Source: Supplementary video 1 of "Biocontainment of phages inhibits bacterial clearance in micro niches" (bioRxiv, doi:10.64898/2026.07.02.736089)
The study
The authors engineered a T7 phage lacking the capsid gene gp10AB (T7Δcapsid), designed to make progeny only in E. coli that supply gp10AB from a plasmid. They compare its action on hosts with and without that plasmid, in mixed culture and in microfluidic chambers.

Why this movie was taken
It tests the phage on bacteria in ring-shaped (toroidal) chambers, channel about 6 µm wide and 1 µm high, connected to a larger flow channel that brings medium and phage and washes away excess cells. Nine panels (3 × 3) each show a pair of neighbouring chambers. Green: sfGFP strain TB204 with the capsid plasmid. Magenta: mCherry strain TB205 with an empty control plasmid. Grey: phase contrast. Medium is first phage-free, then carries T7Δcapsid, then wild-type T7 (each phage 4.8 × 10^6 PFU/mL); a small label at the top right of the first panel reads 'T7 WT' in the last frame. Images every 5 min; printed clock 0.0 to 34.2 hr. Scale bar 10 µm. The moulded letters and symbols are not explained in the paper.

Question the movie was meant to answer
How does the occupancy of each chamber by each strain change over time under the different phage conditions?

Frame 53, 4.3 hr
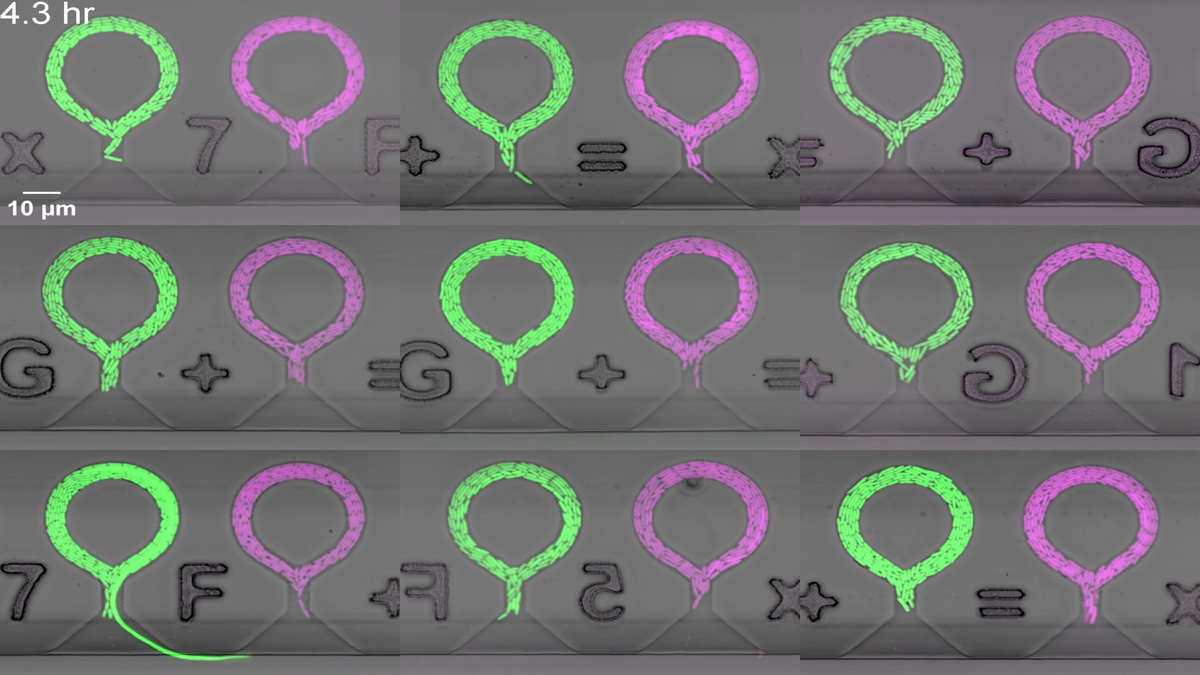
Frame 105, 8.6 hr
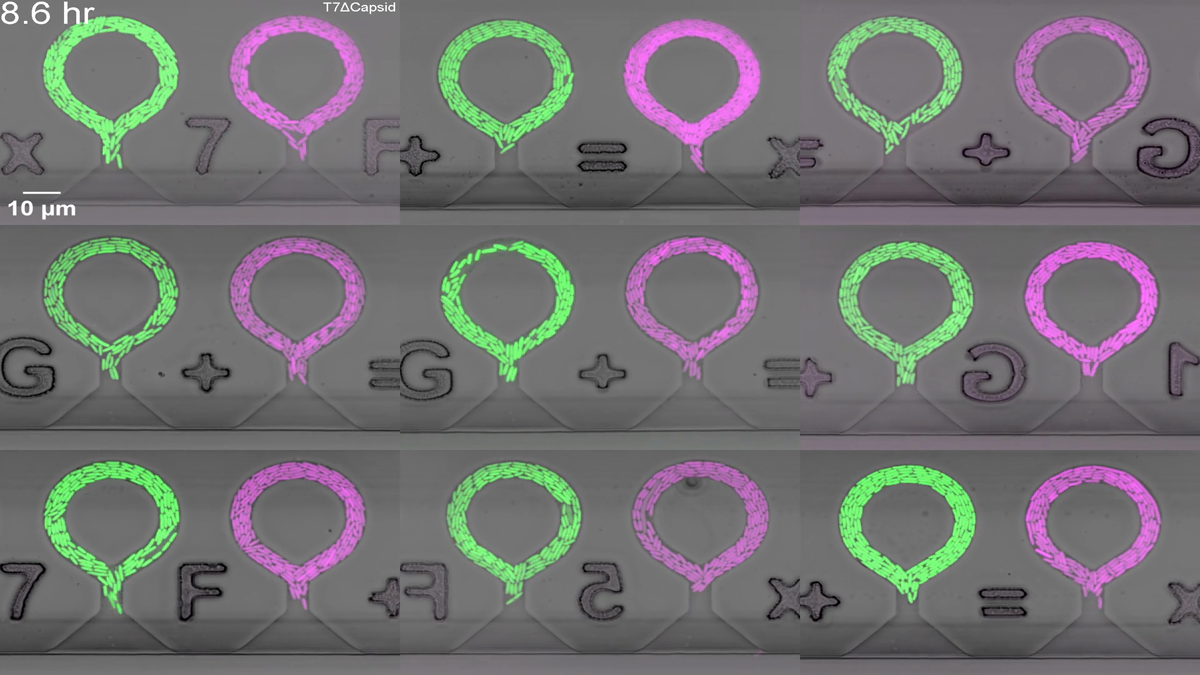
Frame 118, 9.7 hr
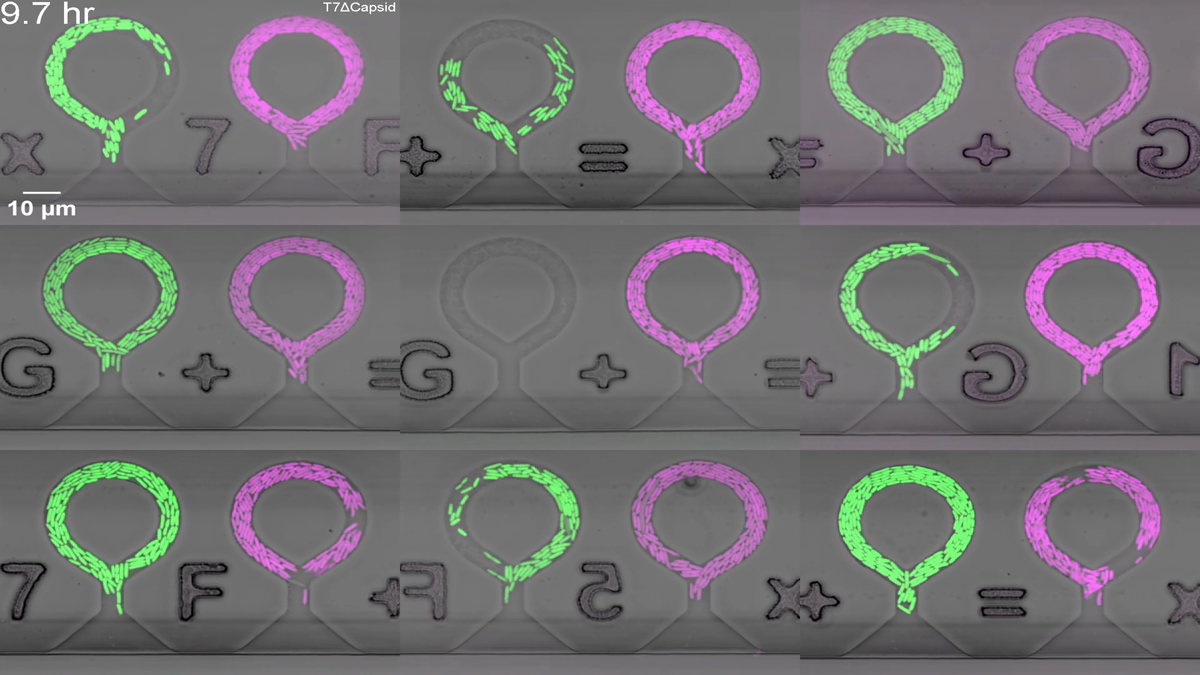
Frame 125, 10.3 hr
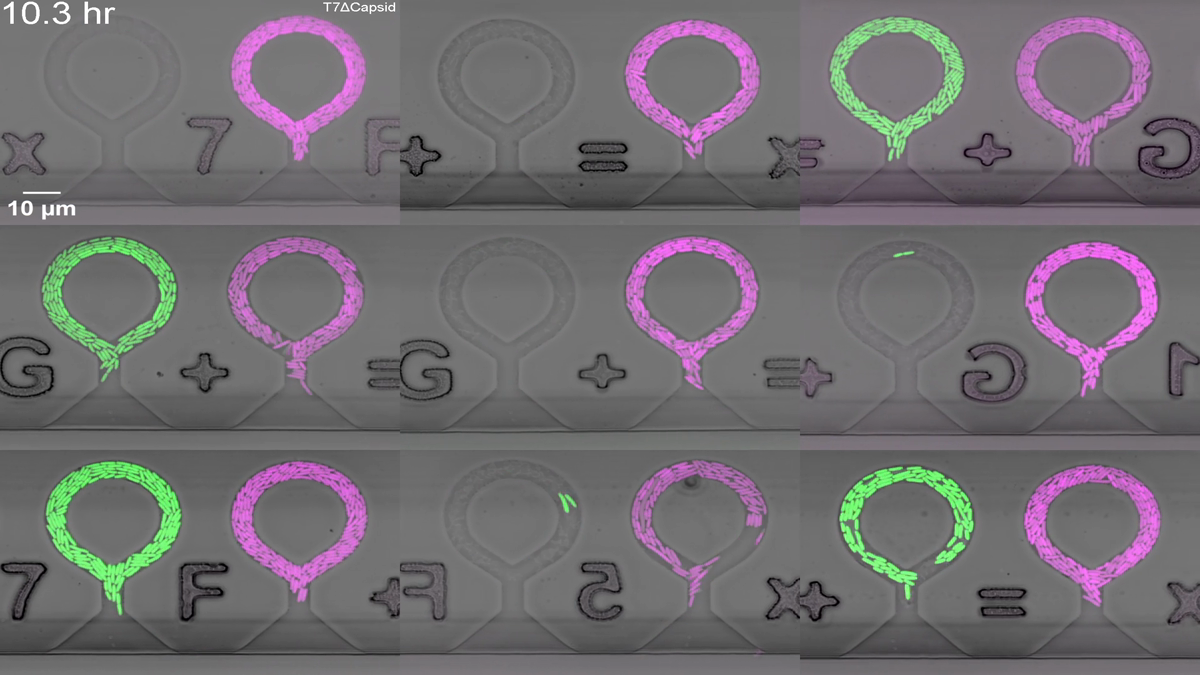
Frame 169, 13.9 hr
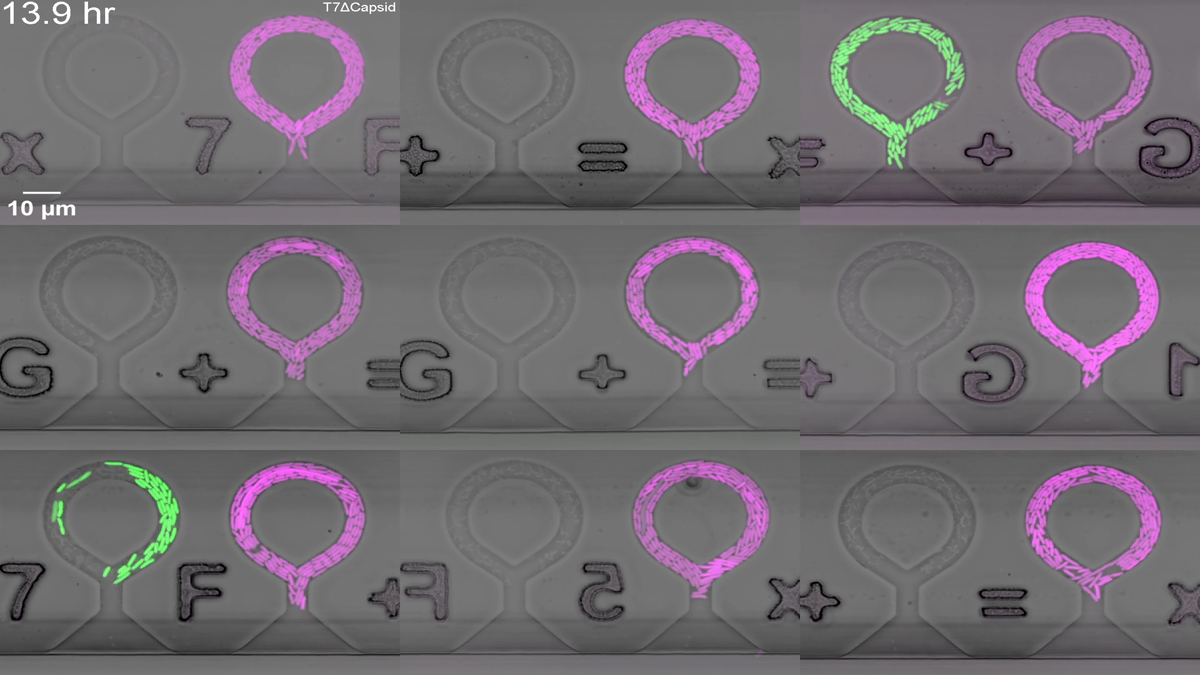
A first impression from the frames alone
A giant sfGFP filament ruptured soon after T7Δcapsid arrived, yet its ring was among the last to clear. Seen: the filament that had trailed from this ring since about 2.1-2.9 hr lost its sfGFP between 7.2 and 7.5 hr and left a pale sheath, 25-40 min after phage entered. The ring was sparse at 7.8 hr, packed again at 9.7 hr, and collapsed only from about 13.4-13.9 hr. Known: a productive T7 lysis should release many phage, and neighbours in a packed ring should then die within a cycle or two. Inference: the rupture was mechanical or stress-driven, or it was a phage lysis that gave few infectious progeny (for example, too little plasmid-derived gp10 for a very large cell), or the lysate escaped into the flow. The notes leaned toward phage lysis, and the six-hour survival of this ring weakens that reading. If phage did cause it, filaments may be poor producers even with the capsid plasmid.

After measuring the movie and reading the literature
Giant bacterial filament emptied, but its neighbours survived
In one chamber of nine, a bacterium roughly 100 µm long lost its fluorescent protein about half an hour after phage medium was labelled, leaving a smooth empty tube, while most bacteria packed against it lived and phage cleared the chamber only six hours later; what killed the long cell is not known.

What killed the filament could not be tested: the movie has no infection marker, no plasmid measure and no count of filament rupture without phage. What follows rests on one filament in one of nine green rings.

Seen: a capsid-supplying cell about 98 µm long, half inside its packed ring and half trailing toward the flow, emerged at about 2 hr and persisted for five hours. T7Δcapsid is labelled from frame 83. Between frames 88 and 90 the filament lost sfGFP along its whole visible length while adjacent rods kept theirs. A smooth tube remained for about 75 min. One neighbouring patch emptied a frame later. Other touching rods stayed bright, and green area on that side was flat for 25 min and then grew. Whole-ring area fell again by frame 95, about 30 min after the rupture, with clean gaps that look like wash-out. Spreading lysis with debris began only near frame 162, making this ring second-latest of nine.

Untested: the cause. I lean slightly, at 50-55%, to death without phage, helped by the medium switch or by ampicillin, which is present throughout while resistance sits on the plasmid. The event came well before the first in-place lysis I found elsewhere, though I checked that frame by frame in only three other rings. By eye the tube differs from phage debris, and a filament under wild-type T7 left none in the neck.

Several results point the other way. The filament failed within 35 min of the label after five quiet hours, and no filament rupture was seen before phage. My texture score did not support a smoother ghost. Faint lines remained in the ring after the wild-type filament died, and phage-lysed rods can also fade gradually. Infection therefore stays at 40-45%. Three mCherry filaments under T7Δcapsid left no ghost, 1 of 4 overall, but they had left the ring within about an hour.

The first reader's observation holds. The reading that ring survival weakens a productive phage lysis is reasonable; 'filaments may be poor producers' is not shown. The nearest opened paper, PMC10519598, finds filaments to be favoured phage targets, with higher bulk yield, and PMC10333910 shows filament length raising lysis under beta-lactams.

The source paper plots this ring's late emptying in Fig. 4iii and attributes variation to chance encounter and wash-out, which suffices for the delay. The parts I read do not mention the filament. What is new is a single unexplained case, of modest interest.

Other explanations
1. T7Δcapsid lysed the filament but few infectious progeny reached the ring (about 40-45%). For: timing; large exposed surface; HK620 and T7 lyse filaments more often; lysate could leave by the channel end; the second patch and the fall in area to frame 95 could be phage deaths that did not spread. Against: survival of rods in contact, no wave for 6 hr, ghost by eye unlike debris. Untested: infection was not marked.
2. Pure mechanical tear by flow (a part of the 50-55%, not separable). For: disturbance at frame 83. Against: this ring itself changed little at that step (7978 to 7542 px) and the tube stayed attached; the failure came 5-6 frames later.
3. Focus, bleaching or display scaling (under 2%): adjacent rods and background steady.
4. The filament slid out and left an impression (under 3%): the tube keeps the same curve in neck and outlet.
Separate question, late clearance: chance encounter and wash-out suffice, since 2 of the 8 other green rings also cleared late (frames 152, 179). I did not check those two for filaments at every frame.

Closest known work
Nearest, opened (passages): PMC10519598. Antibiotic-induced E. coli filaments adsorb more phage, and HK620 and T7 lyse them more often; T7 foci increase with length; HK620 bulk burst size rises 28-36%. Same: filaments and T7. Differs: no packed microfluidic ring, no capsid complementation, and it points to good rather than poor producers.
Also opened (passages): PMC10333910. Single E. coli filament under beta-lactams before lysis, and lysis probability rises with length. Same: filament, then lysis. Differs: sensitive cells, no phage.
Titles and abstract openings only: PMC6884583 (beta-lactamase sheltering in biofilm), PMC8365609 (T7 without holin), PMC1949050 (beta-lactams raise phage yield).
Left as new: one case of a filament emptying inside a packed permissive ring without a lysis wave. Two last searches were refused at the call limit, so the literature check is incomplete.

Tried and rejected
Bleaching, focus, scaling: rejected. Thinning at frames 94-95 and 106 as secondary lysis: judged unlikely, since gaps look clean and thinning also occurs before phage and in mCherry rings, but not excluded. GFP leaking into ring centre or flow: no rise, uninformative because display values are about zero. Texture score for ghost against debris: gave no support, contaminated by rods. Automated rod count: failed because rods merge. Pale or grey rods in the mCherry partner ring at frames 83-85, 116 and 118 could be dead cells or movement between channels; not resolved. Video 2: no comparable filament in the 8 frames viewed.

